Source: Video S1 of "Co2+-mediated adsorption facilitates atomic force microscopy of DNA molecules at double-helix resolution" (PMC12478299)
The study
The authors hold purified DNA on mica, a flat mineral support, using divalent metal ions as a bridge between the two negatively charged partners. They compare cobalt (Co2+) with nickel (Ni2+) as the bridging ion for AFM in liquid.

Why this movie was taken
It belongs to a series in which ion type and concentration are varied and DNA is filmed by high-speed AFM. Here the condition should be 1 mM Co2+, though no label confirms it. The sample is linear 496-base-pair DNA, PCR-amplified from phage lambda, in buffer at room temperature; no cells. There is no fluorescent marker: colour shows height (bar -0.5 to 1.5, presumably nm), brighter being taller. Single panel, scanned at 300 lines per s with 512 lines, so about 1.7 s per image; clock in seconds. Images were flattened and drift-aligned. Scale bar 60 nm. The file may join several clips, so the field may change and the clock may restart.

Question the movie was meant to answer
At this ion concentration, do individual DNA molecules move or change shape on the surface over time, and if so, how?

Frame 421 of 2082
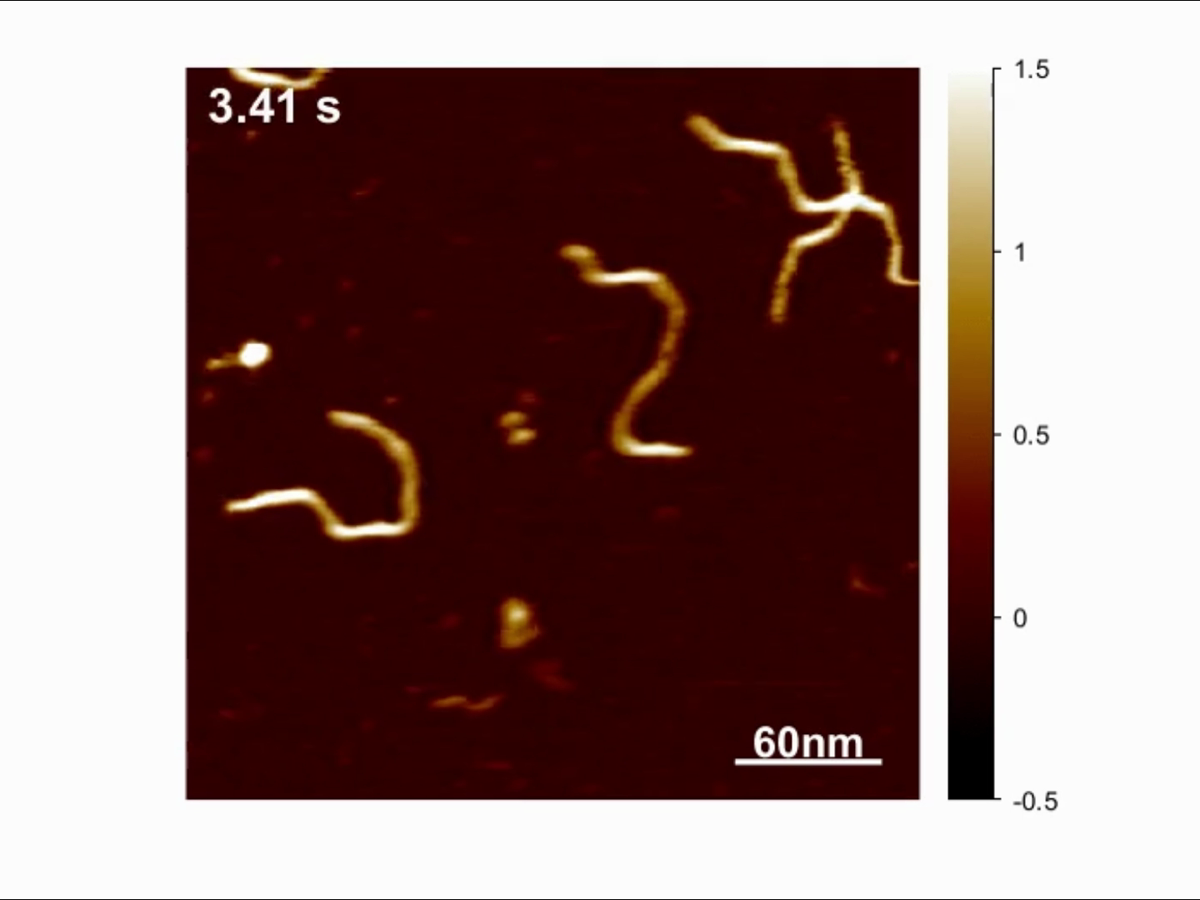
Linear 496-bp DNA duplexes lie on mica in buffer, held by divalent cations, presumably 1 mM Co2+, between the DNA's phosphates and the negatively charged mineral. Whether the ions act as discrete bridges or as correlated counterions is unsettled in other work (PMC4326959); I will speak of bridges. The attachment is a balance: too weak and DNA slides or desorbs, too strong and it freezes in place. DNA is also stiff, with a persistence length of about 50 nm in other work, so bends cost energy. In the preceding clip, 1A, one right-angled duplex kept its corner to 169 s, while neighbours' ends hooked and uncurled.

At 3.41 s in 1B, two complete duplexes, one S-shaped and one U-shaped, trace as continuous threads of roughly 140 nm, somewhat short of the 170 nm expected for B-form DNA. Their unbroken outlines mean neither moved far during the scan. Several bends are tighter than relaxed DNA would favour, perhaps because local bridges pin them. Two other duplexes probably cross, since four arms meet at a taller junction. Heights are mostly about 0.9–1.5 nm, below the 2 nm duplex diameter, as is usual under a pressing tip; the taller horizontal stretches probably reflect scan direction, not structure. The compact globule and small specks could be DNA fragments, contaminants or ion deposits. One image cannot separate pinned from mobile.

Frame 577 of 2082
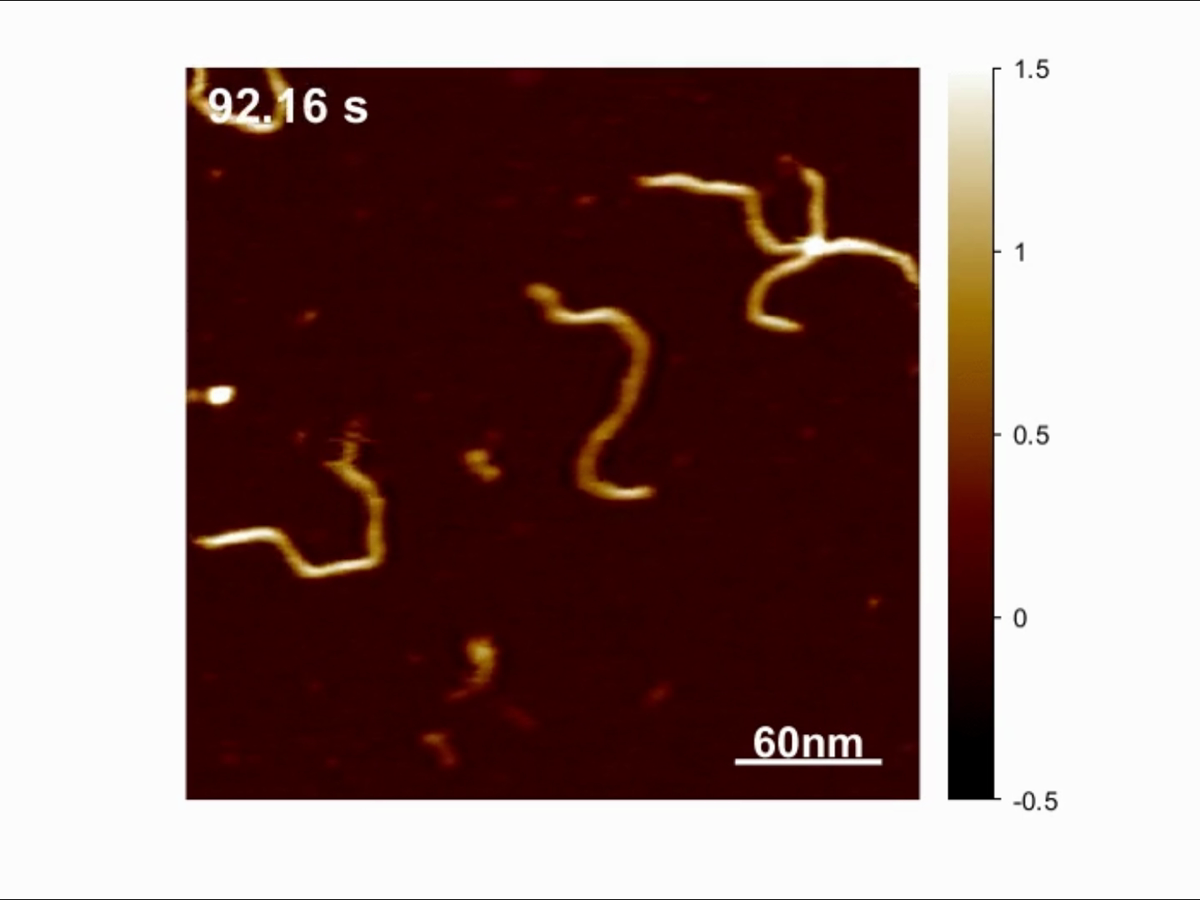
The duplexes stay held along most of their middles while their ends come loose and re-attach, so this condition gives partial pinning. The whole field shifts together, which is drift; relative to it, the S-shaped molecule keeps its overall contour for about 89 s, but the stretch below its upper bend is briefly ragged near 30 s and its lower foot streaks near 35–42 s, so its bridges are also exchanging. The U-shaped molecule keeps its base, but its upper end swings between inward and upright positions over roughly 25 nm. Its opposite end hooks at 10.24 s and is forked or streaky between about 75 and 87 s, so it too is loose. At 92.16 s the upper end looks broken and streaky, probably because it moved between scan lines.

In the crossed pair, the junction holds while the arms change. The lower arm's tip turns into a hook between about 32 and 46 s and stays so, as if it had found new bridges; the right arm alternately extends and curls back. Ends are probably freer because they are tethered from one side only, though tip pushing could contribute. The lower tip appears taller once it lies horizontally, supporting the scan-direction explanation for height.

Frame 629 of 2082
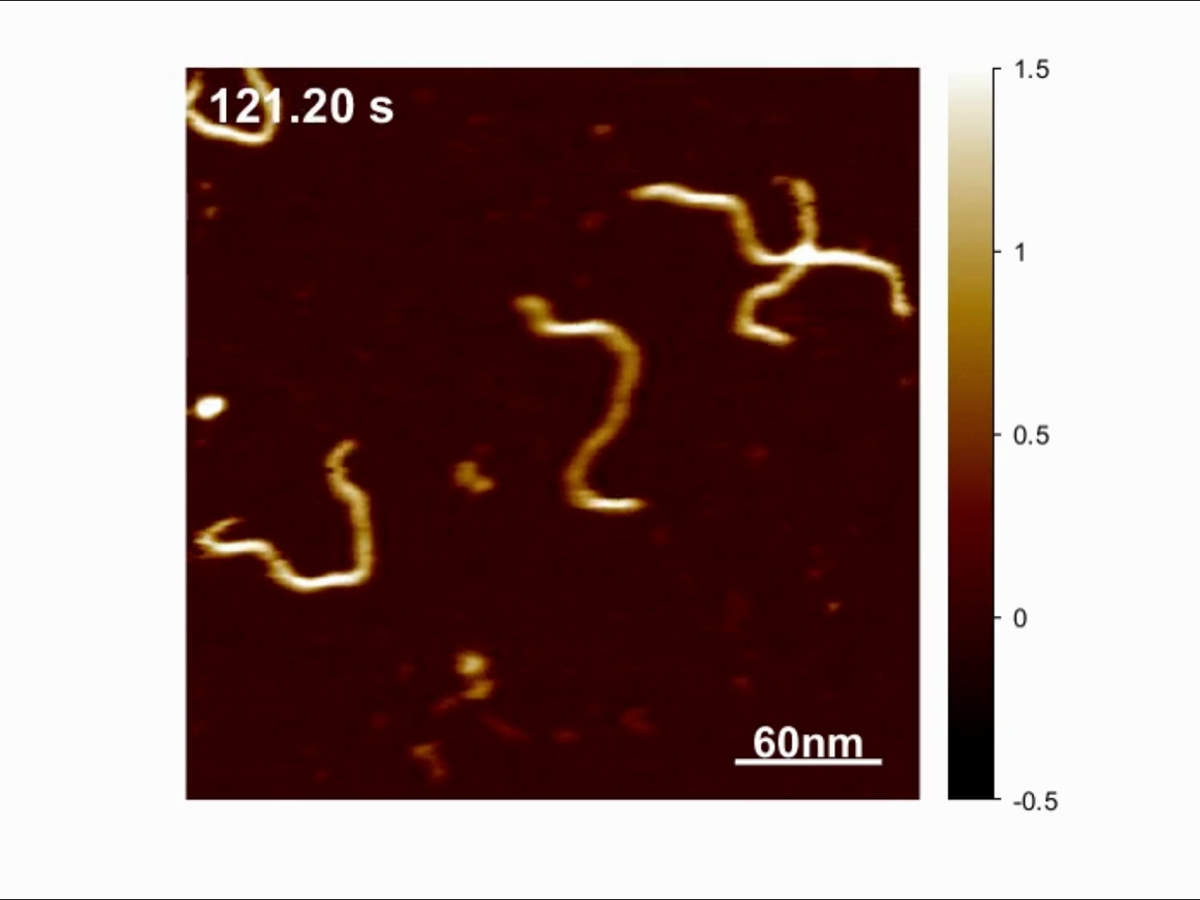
The duplexes are still held along their middles, but the balance of bridges at their ends keeps shifting. The U-shaped molecule's upper end is forked at 95.57 s. It probably switched position while the tip crossed it, within tens of milliseconds at this line rate, so the fork is unlikely to be two separated strands. That end then lies straight and slanted at 100.70 s, stands upright with similar outlines from 105.80 to 116.10 s, as if new cation bridges had caught it, and has curled the other way by 121.20 s. Its opposite end, sharply traced for most of this interval, looks forked again at 121.20 s, as it did between about 75 and 87 s, so that end also alternates between held and loose.

In the crossed pair, the junction holds while the lower arm goes from a smooth curve to a kinked one, and the right arm's tip now bends sharply downward. Such angular shapes suit a stiff duplex caught at a few points. The S-shaped molecule keeps its contour, so pinning differs between molecules in the same solution.

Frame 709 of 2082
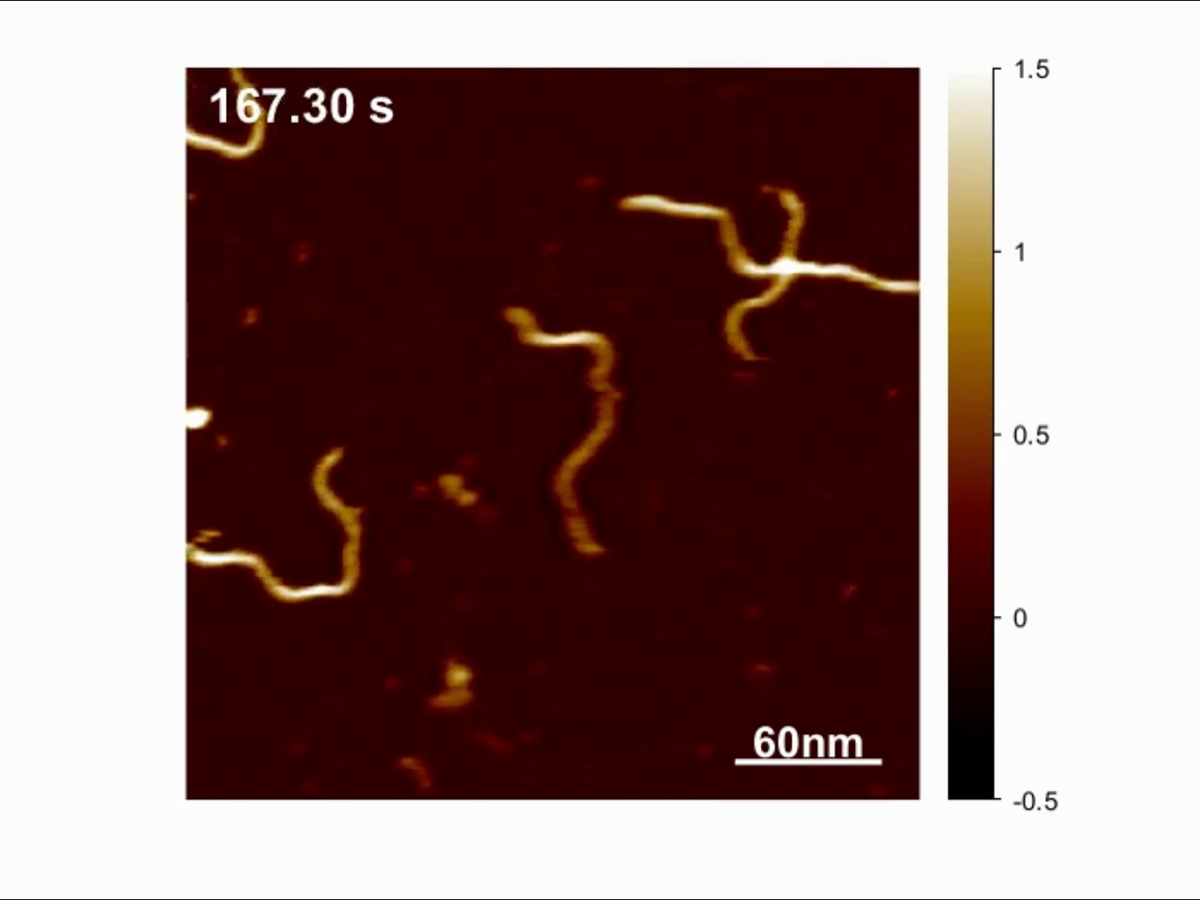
The S-shaped duplex, the steadiest molecule so far, repeatedly loses and regains its hold at one end, so its pinning there was long-lived rather than permanent. Its lower foot, about 25 nm long, looks doubled at 128.00 s, probably because it moved between scan lines, and points downward at 134.80–143.40 s. It is streaky at 146.80 s, folded back to its old horizontal position at 148.50 s and still partly folded at 150.20 s, then points downward again from about 153.60 s. DNA stiffness favours the open form, so bridges must have recaptured the costly bend for only a few seconds. By 167.30 s the upper bend is kinked and the stretch below it ragged, as it briefly was near 30 s, so this molecule's middle also shifts; tip pushing could contribute.

In the crossed pair, the junction and left arm hold. The right arm straightens by 128.00 s and is mostly extended, apparently re-caught, although its tip curls back at 153.60 s. The lower arm's hook opens, reappears briefly at 134.80 s and is curved again at 167.30 s. The U-shaped molecule's upper end lies inward from 128.00 to 150.20 s and is upright again by 160.40 s. Bridges therefore seem to exchange over seconds at ends, and more slowly along the middles.

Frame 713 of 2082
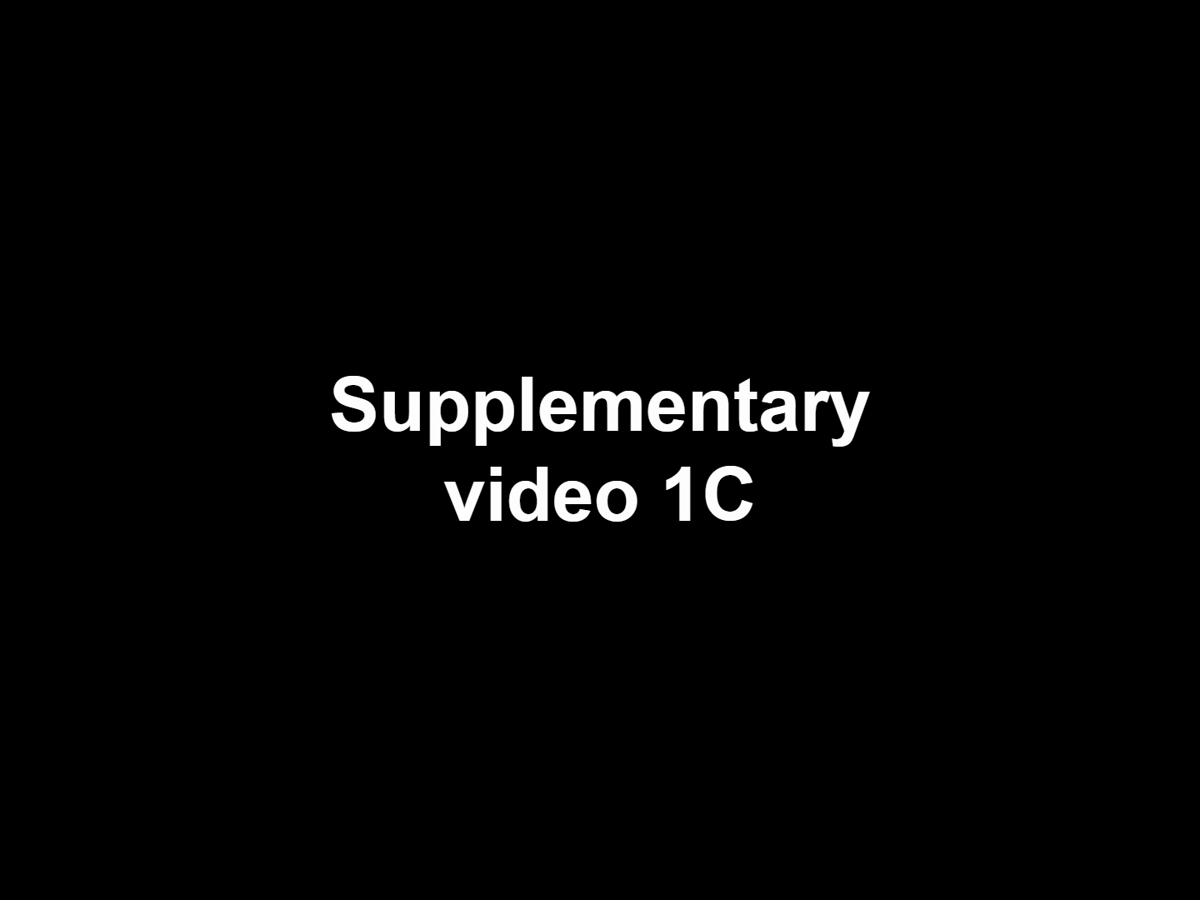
The record of these duplexes ends here, because a title card for video 1C replaces the surface, so their disappearance is an editing cut and not desorption. At 167.30 s, the last image before the cut, both complete duplexes and the crossed pair were still adsorbed. Over nearly three minutes the cation bridges therefore let ends and some bends rearrange while holding each molecule in place overall. Whether the raggedness in the middle of the S-shaped duplex would have spread into sliding or release is unknown.

The card names no ion or concentration, so 1 mM Co2+ remains an assumption for the clip just seen and for the next one. Molecules in 1C should be treated as new until their shapes and clock show otherwise. If they too keep their middles while their ends move, partial pinning would look like a general property of the condition, provided the ion is the same.

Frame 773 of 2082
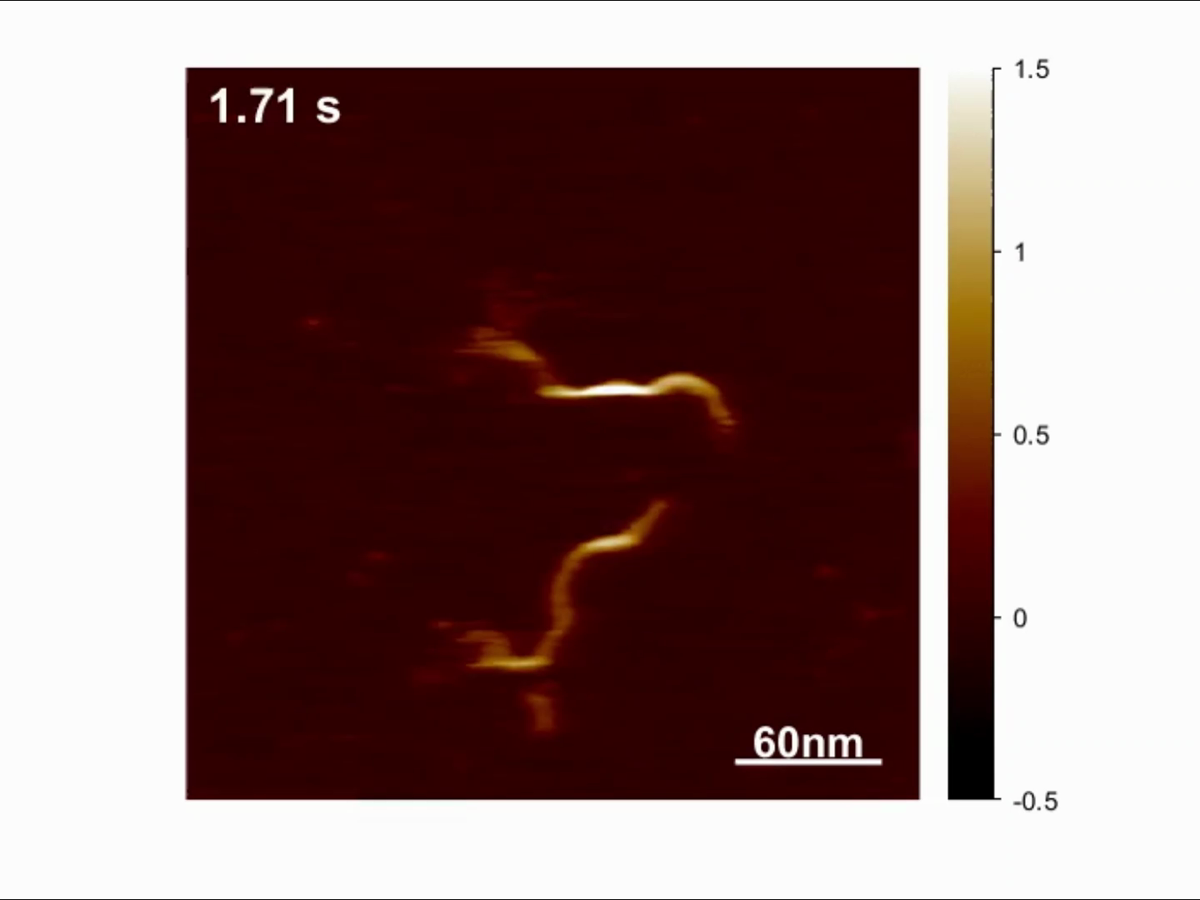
Two new duplexes lie on a fresh patch of mica, and both appear held along their middles while their ends are looser, the same partial pinning as in the previous clip. At 1.71 s the middles trace as continuous threads, so they stayed put while the tip crossed them. The upper molecule's left end dissolves into streaks and a faint haze reaching about 25 nm beyond it, as expected if that end swept over the surface between scan lines, with few lasting cation bridges. The lower molecule's left end looks doubled, probably for the same reason.

The clear contours span only about 115–130 nm, short of the roughly 140 nm traced by the sharper molecules in the previous clip, so some length is probably lost in these moving ends; the molecules could also be shortened. The faint piece beneath the lower duplex may be its end caught in another position, or a separate fragment. Weaker attachment than before is possible, but one image cannot show it.

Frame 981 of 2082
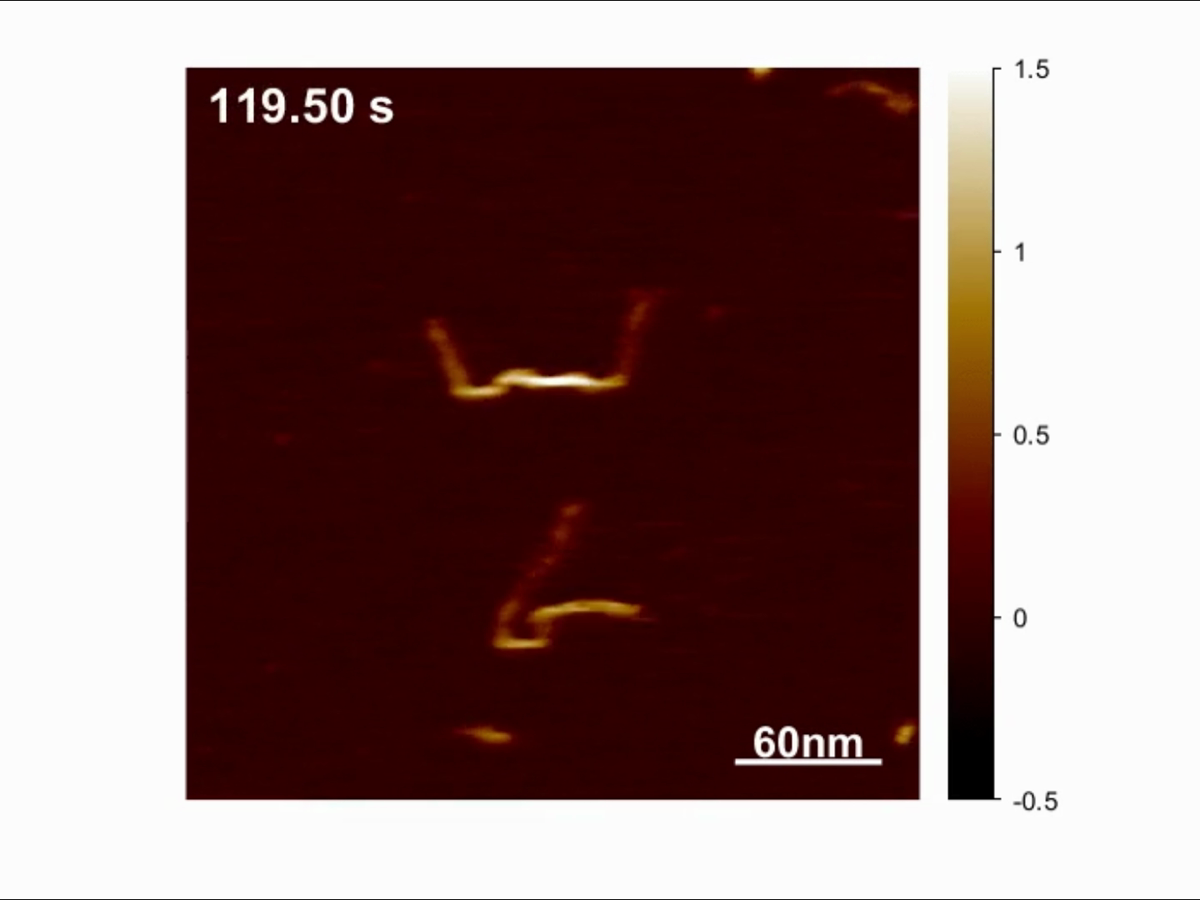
Both duplexes keep exchanging bridges, but the upper one settles while the lower one loses its old contour, so pinning again differs between neighbours. In the upper molecule the middle holds as the left end hooks inward and the right points downward at 22–41 s. Both ends blur at 61.44 s, then extend upright and keep those positions from 81.92 to 119.50 s, probably caught by new bridges. Its contour reaches about 135–140 nm when the ends are clear, supporting the idea that the missing length was in moving ends.

The lower molecule's free end lies straight out at 3.41 s, then curls up or under, and from 58 s folds back along its own middle. This tight loop is costly for stiff DNA; it lasts to about 85–90 s and has opened by 95.57 s. The larger refolding comes in three steps: the free end is folded up over the middle at 109.20 s, the whole molecule is smeared at 112.60 s, and a new sharp V stands at 117.80 s. Which arm is which is uncertain, but its middle must have rearranged within seconds. The piece beneath persists regardless of where that end goes, so it is more likely a separate fragment. Pushing by the tip could contribute.

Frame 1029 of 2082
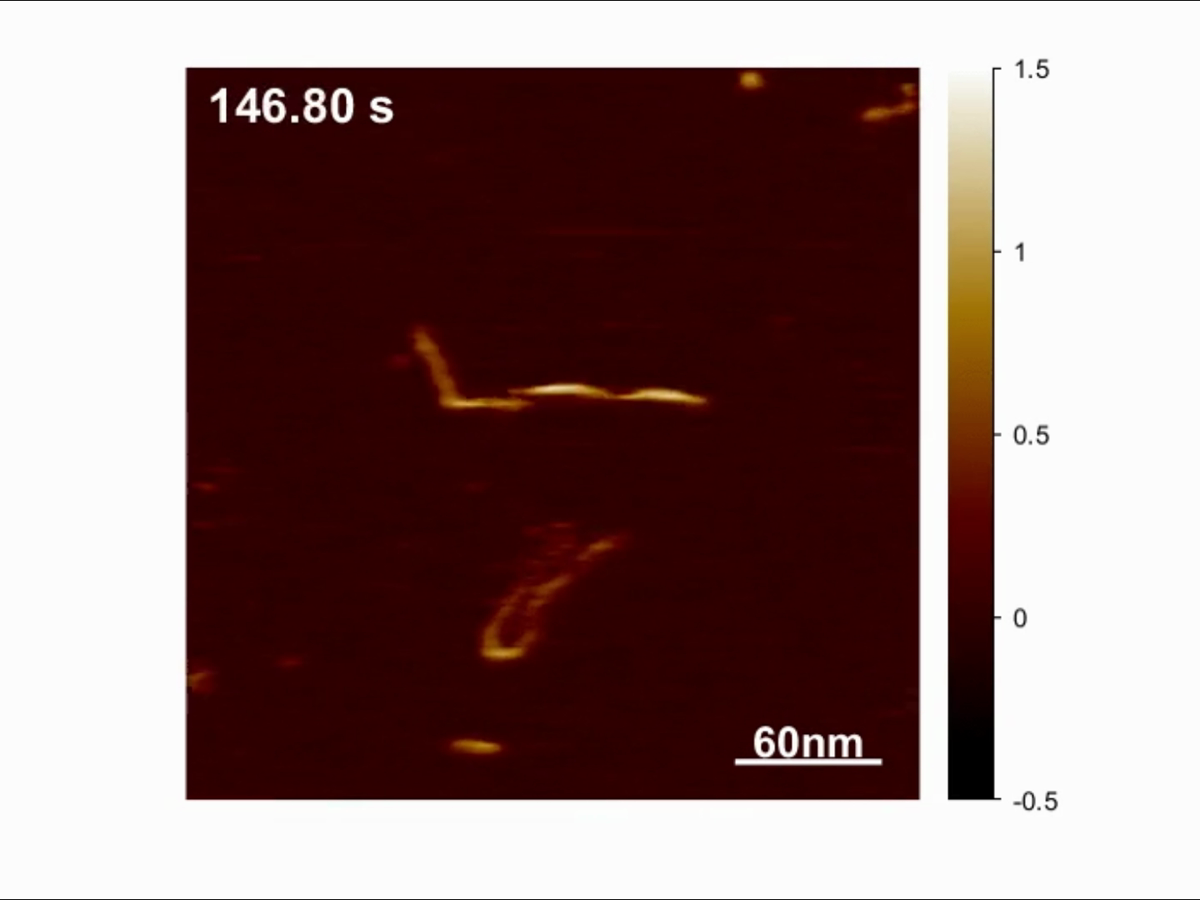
The upper duplex lets go of a bend at one end, while the lower one swings an arm around a held fold. The upper molecule's right end, upright through 133.10 s, looks doubled at 136.50 s, forms a step by 138.20 s and lies flat, roughly in line with the middle, by 145.10 s. Its left arm and corner hold, and the contour is still about 135–140 nm, so bridges at the right bend probably failed, letting stiffness straighten it before new ones caught it.

The lower molecule's right arm looks doubled or ragged at 129.70 and 133.10 s, then appears in both old and new positions at 143.40 s, so it probably jumped during one scan. From then on the arms meet or cross above the fold, enclosing a narrow loop, and their blurred tips diverge beyond the contact. The fold, about 17 nm wide, barely moves; it lies near mid-contour, so cation bridges there probably hold a costly bend. Cations may also reduce repulsion where the arms touch, and tip pushing could have helped. Whether one arm lies over the other is unresolved.

